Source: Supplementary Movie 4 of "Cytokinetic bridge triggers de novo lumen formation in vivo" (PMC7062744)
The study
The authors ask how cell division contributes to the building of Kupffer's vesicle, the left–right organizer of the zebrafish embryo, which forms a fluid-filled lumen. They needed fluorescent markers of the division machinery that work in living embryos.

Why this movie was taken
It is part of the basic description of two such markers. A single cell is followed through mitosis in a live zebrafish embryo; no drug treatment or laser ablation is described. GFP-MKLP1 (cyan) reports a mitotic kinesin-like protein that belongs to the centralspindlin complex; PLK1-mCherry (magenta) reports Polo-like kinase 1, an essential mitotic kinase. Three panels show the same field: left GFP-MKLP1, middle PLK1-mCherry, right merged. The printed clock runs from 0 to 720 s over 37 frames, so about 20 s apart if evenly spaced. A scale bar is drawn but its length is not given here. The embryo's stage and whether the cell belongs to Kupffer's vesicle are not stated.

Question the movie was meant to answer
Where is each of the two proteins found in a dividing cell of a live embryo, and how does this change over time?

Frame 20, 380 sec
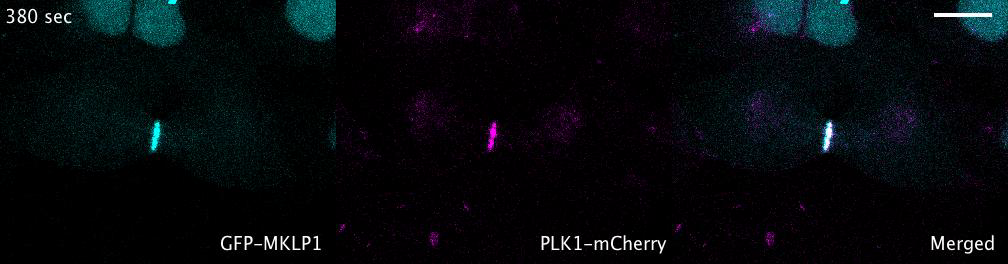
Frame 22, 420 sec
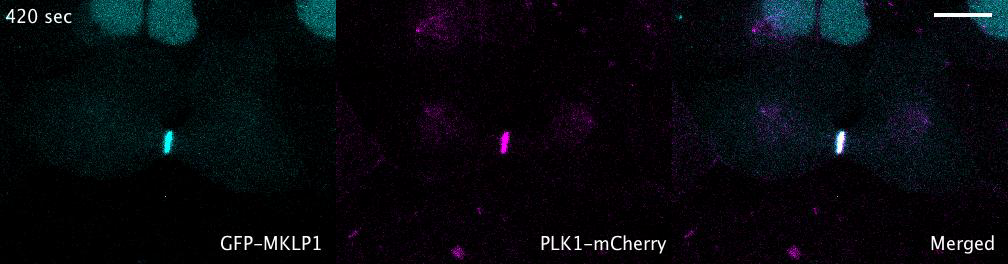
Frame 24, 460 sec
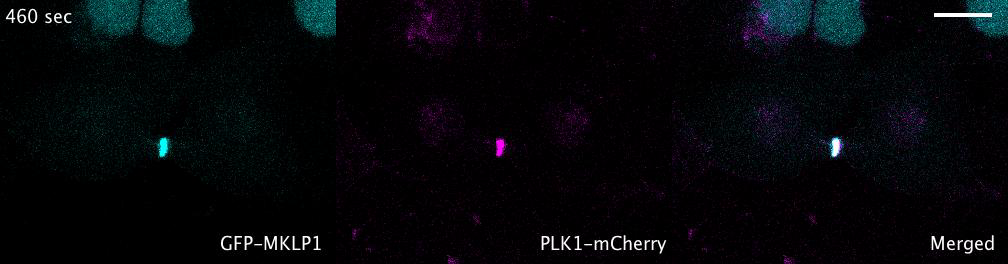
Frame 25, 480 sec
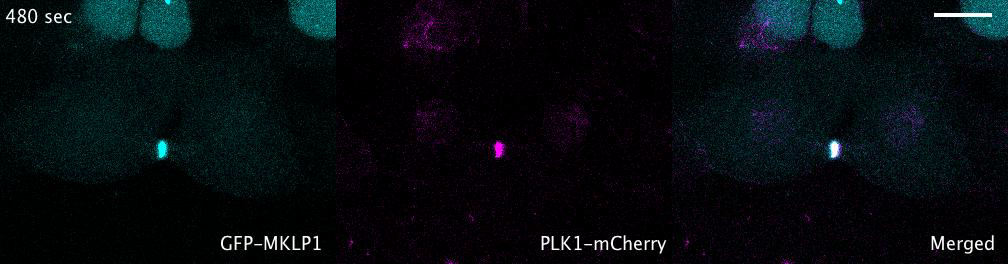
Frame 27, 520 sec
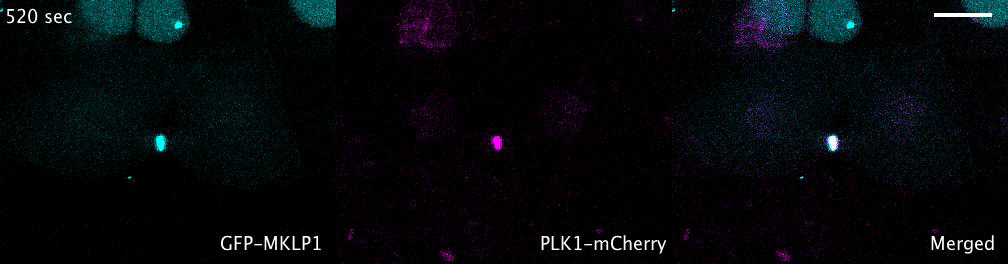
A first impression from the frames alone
Bright compact MKLP1 body without visible PLK1 travels around a neighbour's nucleus. Seen: a bright MKLP1 body appears at the nucleus at 360-380 s. One, possibly the same, is seen again at 480-580 s, passing along the nuclear rim, flattening at 560 s and coming clear of the nucleus at 580 s. It is gone at 600 s. It is about as bright as the new midbody but has no obvious PLK1. Known: MKLP1 persists in midbody remnants, whereas PLK1 is normally lost by degradation. Inference: it may be an inherited or engulfed midbody moving along microtubules or the cell surface. That would make the MKLP1-positive, PLK1-negative state a readout of midbody age.

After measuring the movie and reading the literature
Old division remnant probably moves past neighbour's nucleus
In one live zebrafish embryo movie, one small bright speck of the division protein MKLP1 with no detectable PLK1 kinase moves along the outline of a neighbouring cell's nucleus; it is most likely a leftover from an earlier division, and similar specks are visible but not discussed in the authors' own fixed images.

The tests that would identify this body cannot be run here. There is no parent division to track back to, no second midbody marker on it, no membrane marker, no cytoskeletal disruption and no depth information. What follows is limited by that.

In one movie, one compact body rich in GFP-MKLP1 passes along the outline of a neighbour's nucleus and comes clear of it. It appears at 360-380 s and again at 480-580 s. In between it was probably above the top edge of the picture, so a single object is likely but unproven. In all eight frames its red-to-green ratio is within 0.03 of zero, while the fresh midbody in the same movie stretch reads 0.74-0.86. It covers less than half the fresh midbody's area; similar brightness is clipping. After nuclear drift is removed it moves 0.4-2.3 um per 20 s frame, taking the bar as 5 um. The reported flattening is slight.

The likeliest identity is a remnant of an earlier division. MKLP1 stays bright for a day in midbodies taken up by HeLa cells, PLK1 is degraded in late telophase, and worm embryo cells engulf neighbours' midbodies. The authors' fixed images contain about six detached MKLP1 bodies, about four without visible PLK1 (Supplementary Fig. 2e), and they score scattered MKLP1 or RacGAP dots as midbodies. Such specks are therefore common. Movies 5 and 6 also show free specks, perhaps from one embryo.

Several results weaken the wider claim. Two of those six fixed bodies show some PLK1. Of three free specks in this movie, two lack detectable PLK1 but a third has slightly raised red in six of six frames. Purified post-abscission midbodies contain PLK1. The fresh midbody's red-to-green ratio does fall, to 0.60 by 720 s, but red also fades in the daughters and in unrelated tissue, so bleaching or general loss is not separated from loss at the midbody. PLK1 absence as an age readout is therefore untested.

Nor is transport shown. The pictures are maximum projections, so the body may be inside, outside, above or below the neighbour. Its speed overlaps reported phagosome speeds, but drifting debris could also move this far. An aggregate of the expressed protein remains possible.

The observation holds, the remnant reading is probable, and cause and mechanism are open: a modest new case of a known behaviour. A useful next test follows one midbody through abscission with a membrane marker and bleaching control.

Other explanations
(a) Aggregate of over-expressed GFP-MKLP1: about 22%. For: exogenous tagged protein, specks of varied size, no second marker on this body. Against: midbody-like size, and RacGAP and MKLP1 antibody staining also show detached dots. Not excluded.

(b) Autofluorescent granule or debris: about 12%. For: no unlabelled control. Against: mKate specks in Movies 5 and Suppl. Fig. 3c.

(c) Something else, including an intranuclear body: about 6%. It is clear of the nucleus in frame 30.

Location, if it is a remnant: inside the neighbour about 55%, outside it about 45%. For outside: it runs along an outline and ends at the dividing cell's border. It overlies the nucleus in frame 27, but maximum projection allows above or below. Speed does not decide: it overlaps phagosome rates (1.9-2.5 um/min mean), and fluid-borne debris could also move this far (inference).

Different objects in 19-20 and 25-30: about 25%; within 25-30: about 10%. Drift, bleed or splice: below 2%, since motion survives nuclear registration and shows in two panels.

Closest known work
Nearest: PMC6639393 (opened, passages). HeLa interphase cells take up MKLP1-GFP midbodies, which stay bright for at least 24 h. Same: compact MKLP1 body with an interphase cell. Differs: cell culture; its proteomics still found PLK1.

PMC5087666 (opened, passages): in C. elegans embryos a non-daughter neighbour engulfs the AB midbody. Same: live embryo, neighbour. Differs: NMY-2 marker, worm, no PLK1.

PMC5058720 (opened, passages): PLK1 leaves the midbody in late telophase. Differs: fibroblasts, before abscission.

PMC7994562 (opened, passages): secreted remnants contain MKLP1 and PLK1; counts against PLK1 absence as a rule.

PMC5719076 (opened, passages): 82% of 1 um phagosomes move away after reaching the nucleus.

PMC6983721 (listing only, not opened): apical midbody migration in C. elegans.

Left as new: one live example in zebrafish of an MKLP1 body without detectable PLK1 moving along a neighbour's nucleus. No such report came up in checks.

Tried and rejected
Drift: body still moves after nuclear registration. Missed PLK1: tested against nuclear discs with the midbody as positive control. Equal brightness: rejected. Flattening as an event: not supported. Reappearance after 580 s: only the faint speck near (130,185) was found. PLK1 loss from the fresh midbody: R/G falls to 0.60, but red fades elsewhere as well, so inconclusive. My earlier statement of no clear decline is superseded by a check. Automatic spot search in Movies 5-6 was confounded by bright bridges; those specks rest mainly on viewing.

